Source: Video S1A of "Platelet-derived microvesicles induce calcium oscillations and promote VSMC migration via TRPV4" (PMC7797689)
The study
The authors isolate microvesicles (PMVs) from collagen I-activated rat platelets, mimicking collagen exposure after injury of the vessel lining, and test what they do to the migration and calcium dynamics of vascular smooth muscle cells (VSMCs), in culture and in injured rat carotid arteries.

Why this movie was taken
It is the control of a pair following free migration of single cells: DMEM medium without PMVs (A), to be compared with PMV treatment (B). The cells are cultured VSMCs from the thoracic aorta of male Sprague Dawley rats, passages 4 to 7. Single greyscale panel, apparently transmitted light, with no fluorescent marker visible; the imaging mode for this movie is not stated. The printed clock runs from 00:00:16 to 24:00:10 over 49 intervals, so about 30 min per frame. The label also reads Scene 1 of 1, Beacon 3 of 10. No scale is given.

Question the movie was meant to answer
How, and how far, do individual VSMCs move over 24 h in control medium, as a baseline for comparison with PMV-treated cells?

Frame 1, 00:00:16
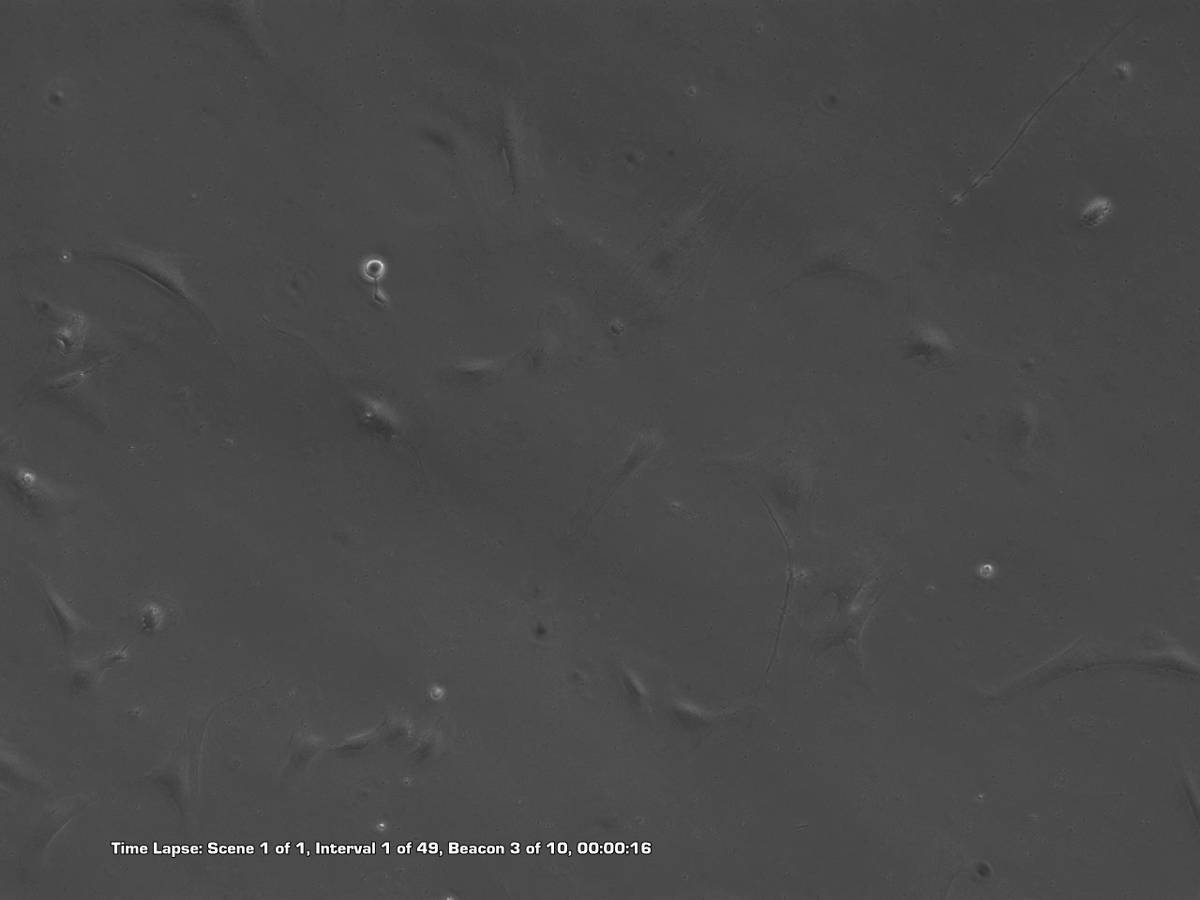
These are vascular smooth muscle cells (VSMCs) from rat aorta, plated sparsely enough that most must crawl on their own rather than as a sheet. In the artery wall such cells are contractile and stay put; in culture, as after vessel injury, they are known to shift toward a synthetic, migratory state. A migrating VSMC typically pushes out a protrusion by actin polymerisation, anchors it through integrin adhesions, and uses myosin II contraction to pull the body forward and release the tail. Platelet factors such as PDGF are known to drive this; here no platelet microvesicles are added, so the movie probes what the cells do unprompted.

At the start, most cells are already attached and spread so thin that they barely alter the transmitted light, and many are spindle-shaped or drawn into long, fine processes, some several cell-bodies long. Such processes could be advancing protrusions or tails not yet retracted; one frame cannot tell which. A few cells are thicker around the nucleus, and some touch neighbours through slender extensions. The few small, round, refractile bodies, one tethered by a thin strand, are probably poorly attached, dying or mitotic cells, or fragments. Direction and speed of movement cannot yet be judged.

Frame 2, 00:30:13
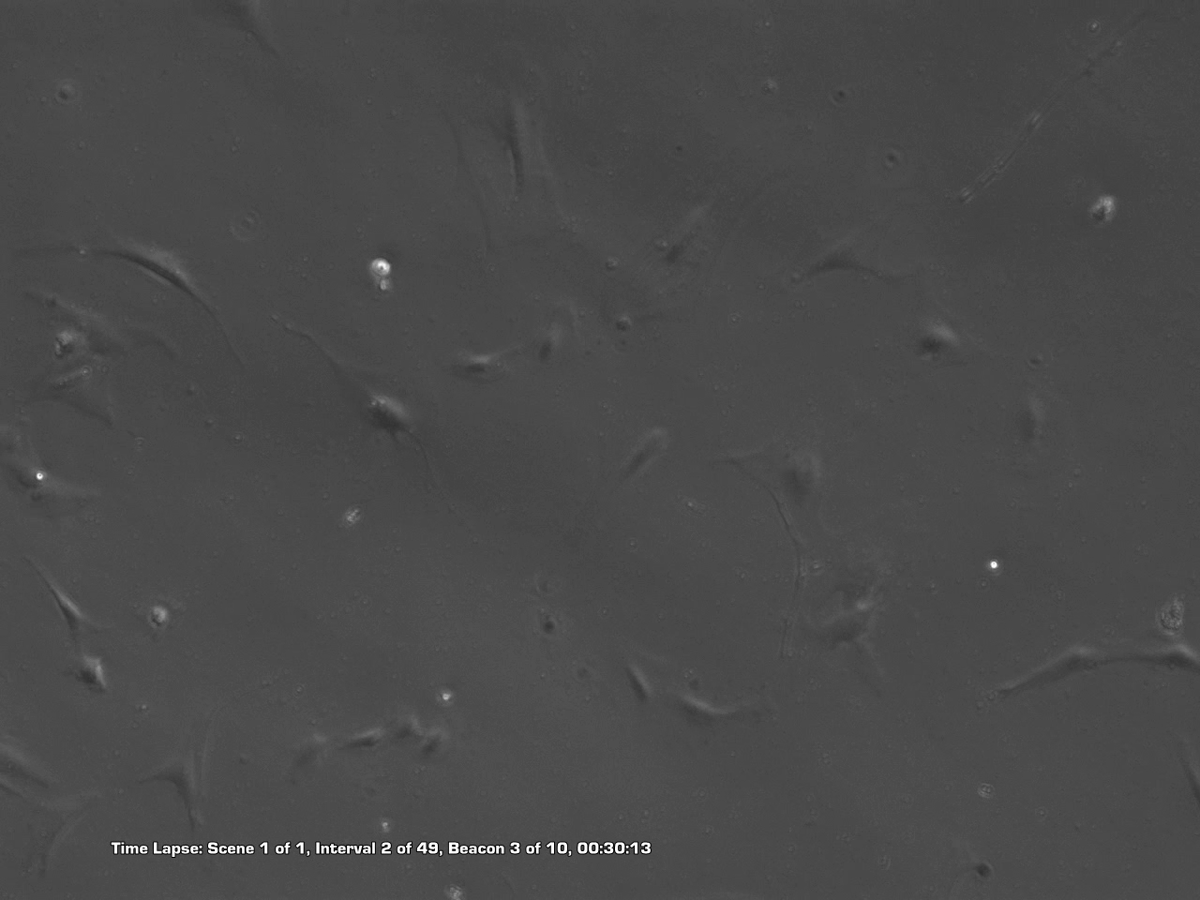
Over this first half hour the VSMCs mostly rearrange their edges rather than travel: nearly every cell body keeps its place relative to its neighbours, once a small shift shared by the whole field is discounted. The cell near the left edge with a long process at each end still holds both and has barely moved, as expected if opposing adhesions balance its pull and neither end has become a clear front.

The clearest change is retraction. At lower left, a cell that reached toward a rounded body has lost that slender extension and gathered into a thicker, compact shape, probably because adhesions at its tip let go and myosin II contraction drew it in. The tethered refractile pair has also closed up, by strand shortening or cell rounding.

Many cells look thicker and sharper, but a focus change could explain this, so it is not evidence of spreading or contraction. The new refractile bodies probably drifted in.

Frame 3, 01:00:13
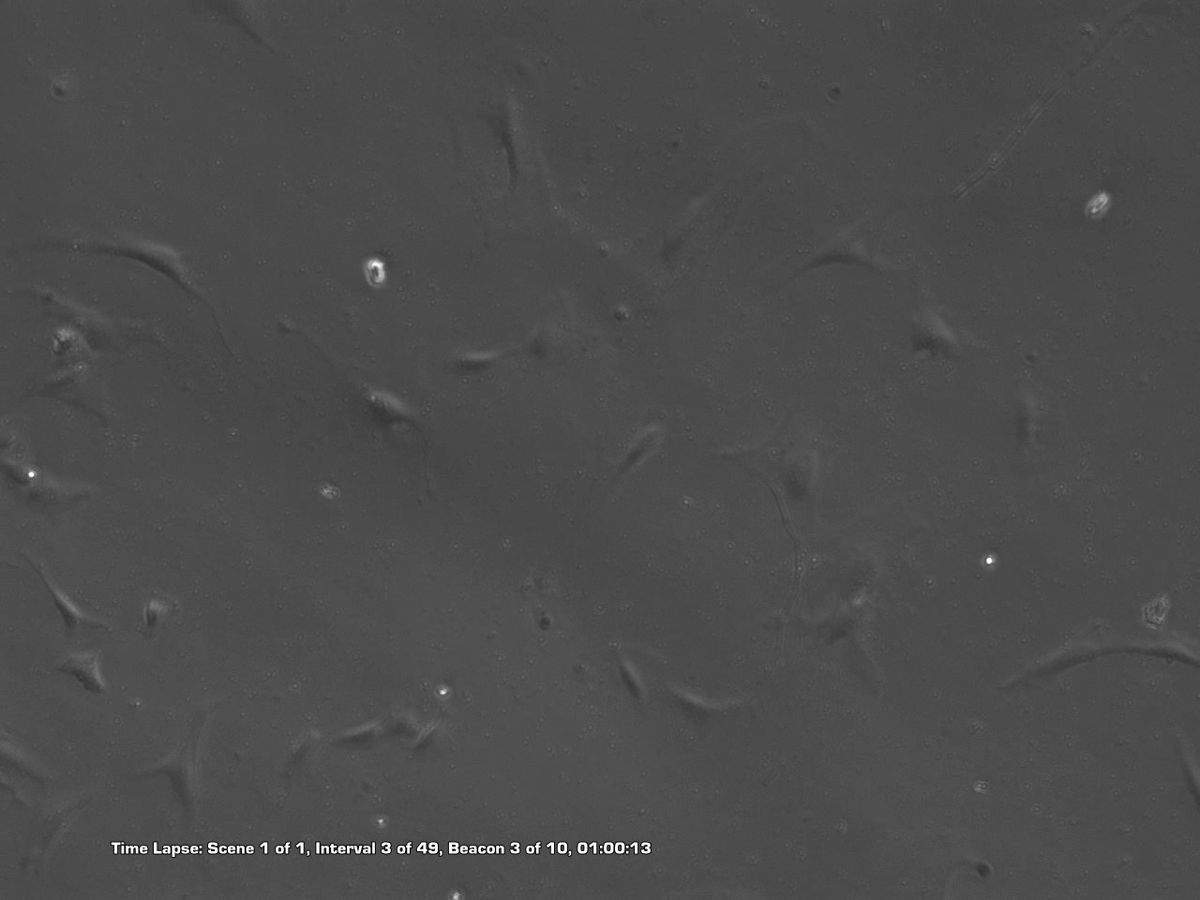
The VSMCs are still reshaping rather than travelling: after discounting the small shift shared by the field, most cell bodies have hardly moved in the first hour, so their protrusions have yet to become net displacement.

At lower left, the cell that had gathered itself in is flattening again into a triangle with drawn-out corners. Its retraction was therefore reversible, probably actin-driven spreading with new adhesions at the corners. The spindle cell just above lengthens a short side process. The rounded body beside them has lost its bright, refractile look and taken on a wedge shape with a thin tail, which suggests a living cell attaching and spreading rather than debris.

The bipolar cell near centre-left shows the opposite: its lower process looks shorter and lies at a new angle, probably from partial release of its tip, while the body holds its place. To its right, the small crescent cell's process still reaches the edge of its neighbour, as it did at the start. The bright round body above the bipolar cell has taken in its tethered satellite and shows a dark bar inside, which could be a metaphase plate, so this may be a cell in mitosis.

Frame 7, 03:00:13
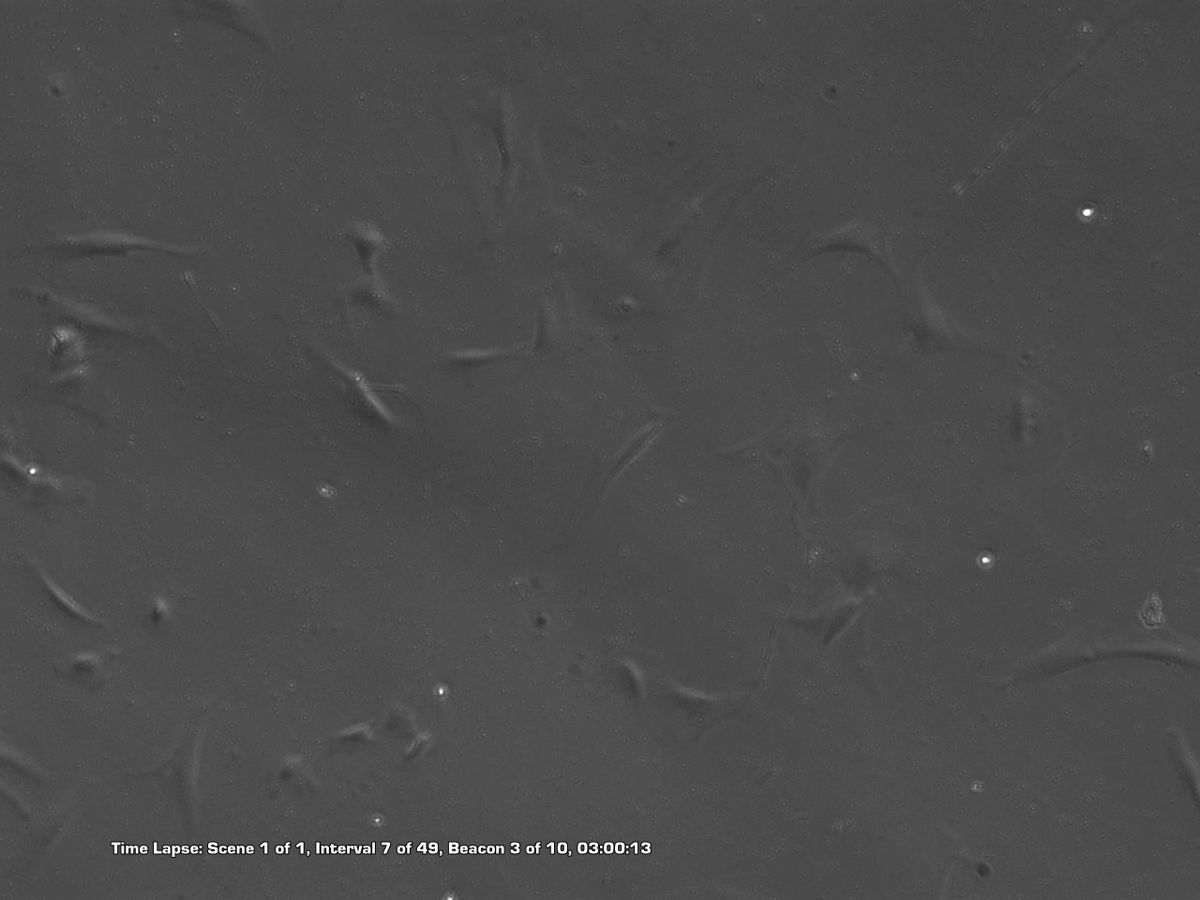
A VSMC appears to have divided during this interval. The bright round body above the centre-left spindle cell became two-lobed within half an hour, and both lobes then lost their refractility and flattened into cells still joined by a narrow bridge. Rounding, cleavage and re-spreading fit cytokinesis better than a dying cell, and the dark bar seen inside the round body at 01:00 would fit aligned chromosomes. DNA is not labelled, so two cells spreading apart remains possible.

Two other cells are changing polarity. The long cell near the left edge straightened and shifted slightly away from its lower process, which thinned and broke, leaving strands on the substrate. Its tip adhesions probably outlasted the pull of myosin II. The centre-left cell pushed out a new blunt end beside its old lower process, which shrank to a side stub; the body stayed nearly in place.

The small wedge-shaped body at lower left is compact again, so its spreading was not sustained. Most other cells still show little net displacement.

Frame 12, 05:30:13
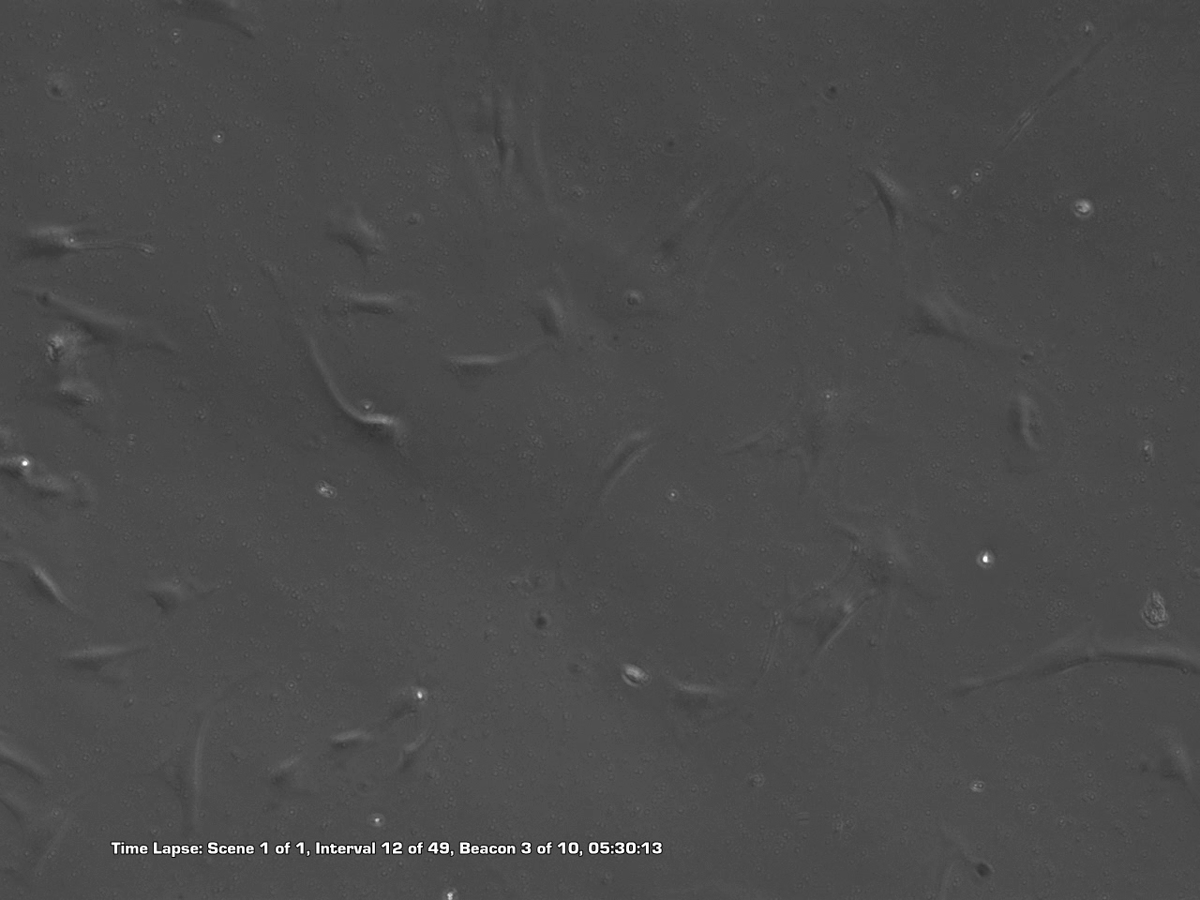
Several VSMCs have now turned shape changes into net movement, though travel is still a cell length or less. The long cell near the left edge gives the clearest front and rear: its body gathered at the left end, then the thinning right process shortened behind it, as expected when myosin II pulls in a tail whose adhesions yield. The arched cell at upper right gave up its left process, compacted, and moved up and right along a new axis, mostly between 04:00 and 05:00. The centre-left cell absorbed its side stub, bent its front sideways and shifted its body modestly, leaving a long tail.

The presumed daughter cells lost their bridge between 04:00 and 04:30 and moved apart, one spindle-shaped, which strengthens the case for division.

At lower left, the wedge-shaped cell is spreading again, so its earlier rounding was temporary. A cell below centre has become compact and refractile, perhaps entering mitosis or detaching; no cleavage is visible yet.

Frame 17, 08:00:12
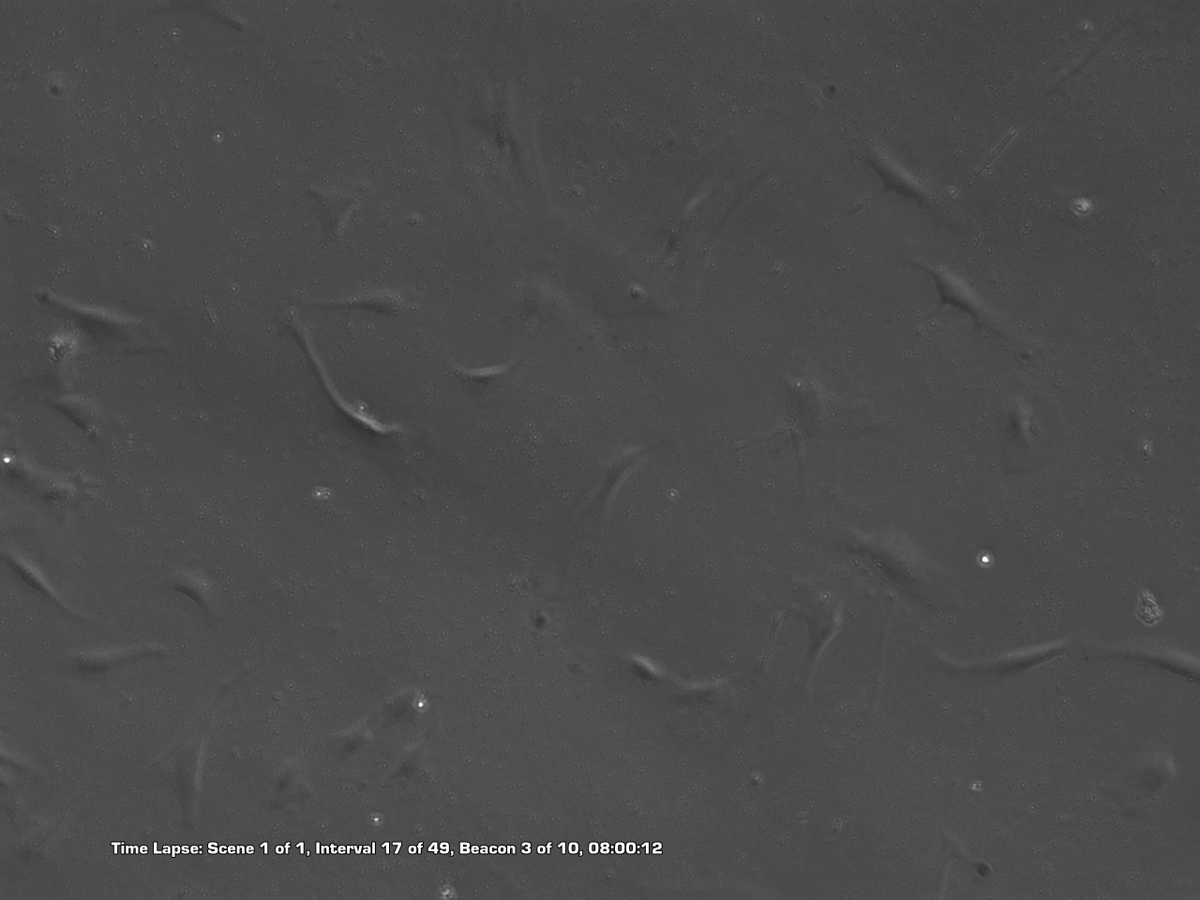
The VSMCs now show clear crawling in a few cells, while most still move less than a cell length. The long cell near the left edge kept the polarity it had gained: its body moved left ahead of its trailing process, mostly after 06:00, and left the field by about 07:30, leaving small remnants. Its later path is therefore lost from the baseline.

The centre-left cell instead drew in its long tail while its front barely advanced, so retraction shortened it without carrying it far. The spindle cell beside it extended a process until their tips met; contact is clear, a junction is not.

Two upper-right cells lengthened into spindles along similar axes, probably as new protrusions anchored. Two overlapping cells at lower right pulled apart.

The refractile cell below centre flattened again without visible cleavage, so detachment or mitosis now looks less likely. The long arch at far right now looks like two cells meeting end to end.

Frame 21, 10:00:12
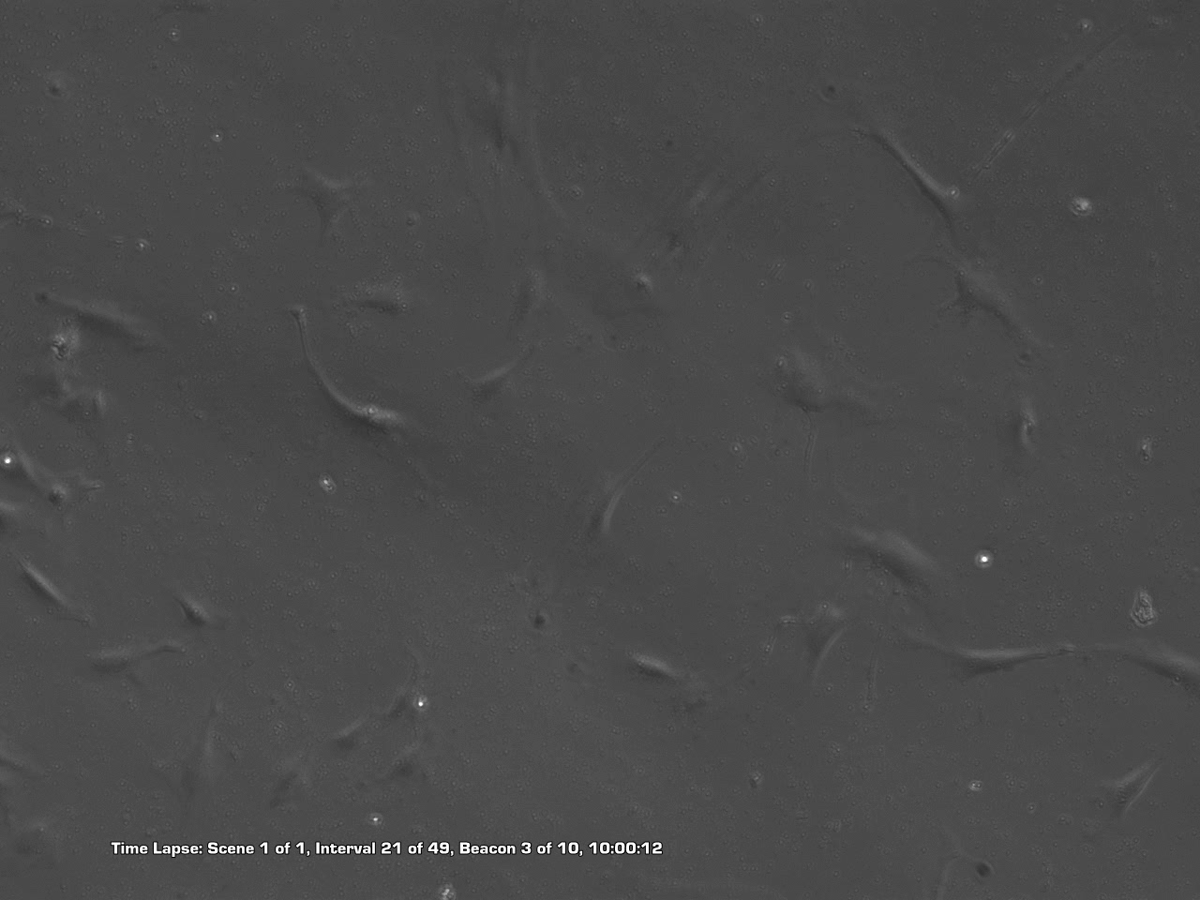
The VSMCs still cycle between gripping and letting go, with little net travel. The spindle cell beside the long centre-left cell drew back the process that touched it, mostly by 09:00, so their contact was brief and probably not a stable junction. The long cell kept its tail tip anchored and barely moved.

Below centre, another cell pulled in its long right-hand tail while its body stayed put: again the rear released without an advancing front. The cell near the middle of the field did travel, its body sliding toward its lower end and leaving a thin process behind, probably as myosin II pulled against front adhesions.

Elsewhere cells changed polarity. Above the small crescent cell, a flat cell narrowed into a spindle, its lower end nearing the crescent's upturned process, and a spread cell at lower right became angular and elongated. The far-right pair still meets end to end, though the left partner's free end extended outward. A cell edge now appears at the left border, but its identity is unknown.

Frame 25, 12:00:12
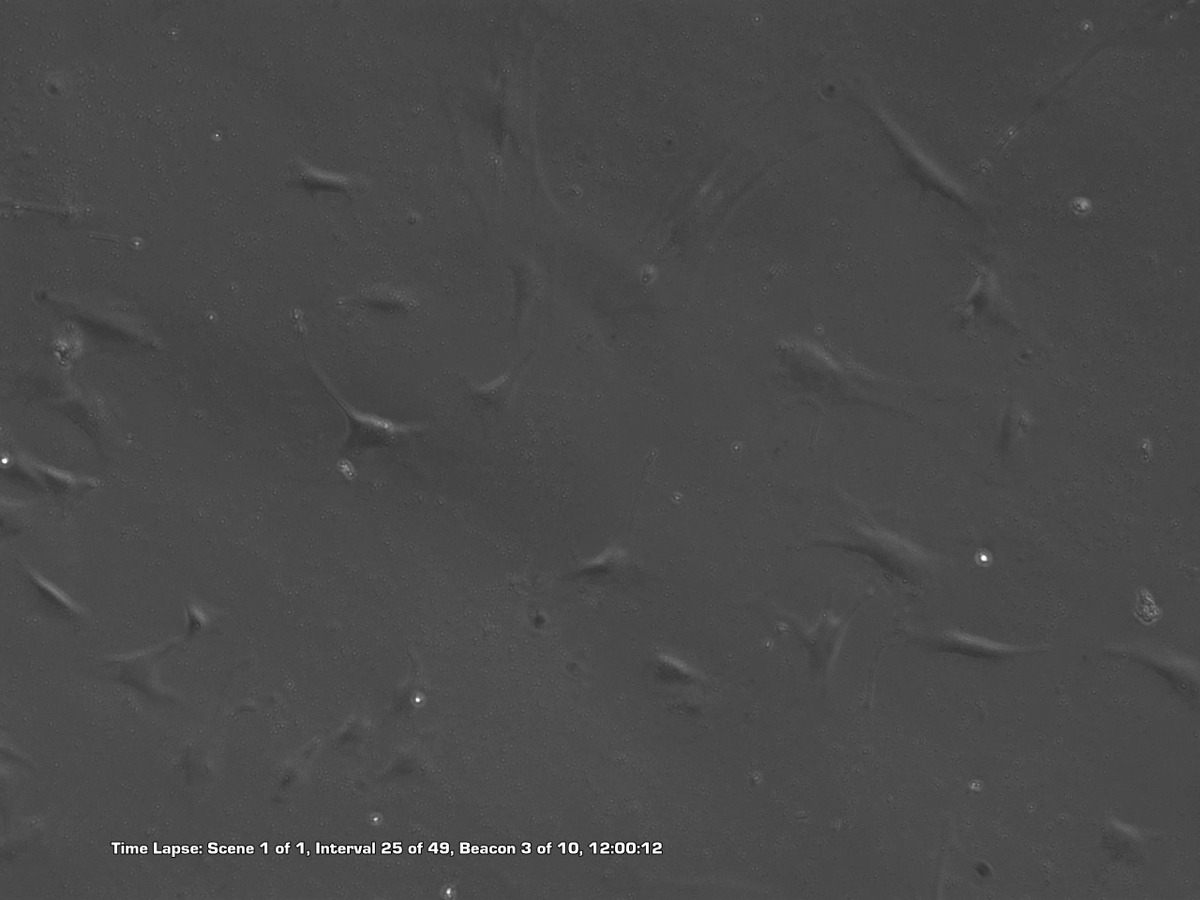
The VSMCs keep repolarising, and at least one still makes headway while it does so. The cell near the middle of the field shows the sequence best. Its long tail released by 11:00, leaving fine strands probably still stuck to the substrate. The body then broadened and kept moving the way it had been going, by nearly half a spindle length since 10:00, and by 12:00 it had drawn out along a new axis, across its path. Its advance therefore outlasted the loss of its tail even though its shape axis turned; probably the release freed the body to follow its front adhesions before protrusion restarted at its sides.

The far-right pair separated by 11:00 as the left partner's tip withdrew, so their end-to-end contact was temporary. The long centre-left cell's tail thinned while its tip stayed put, and its body gained a side corner toward a refractile body, suggesting the old adhesion is weakening as new ones form.

The star-shaped cell at upper left contracted into a short spindle, and the angular lower-right cell compacted, then flattened again. At lower left, one cell's process now reaches its compact neighbour.

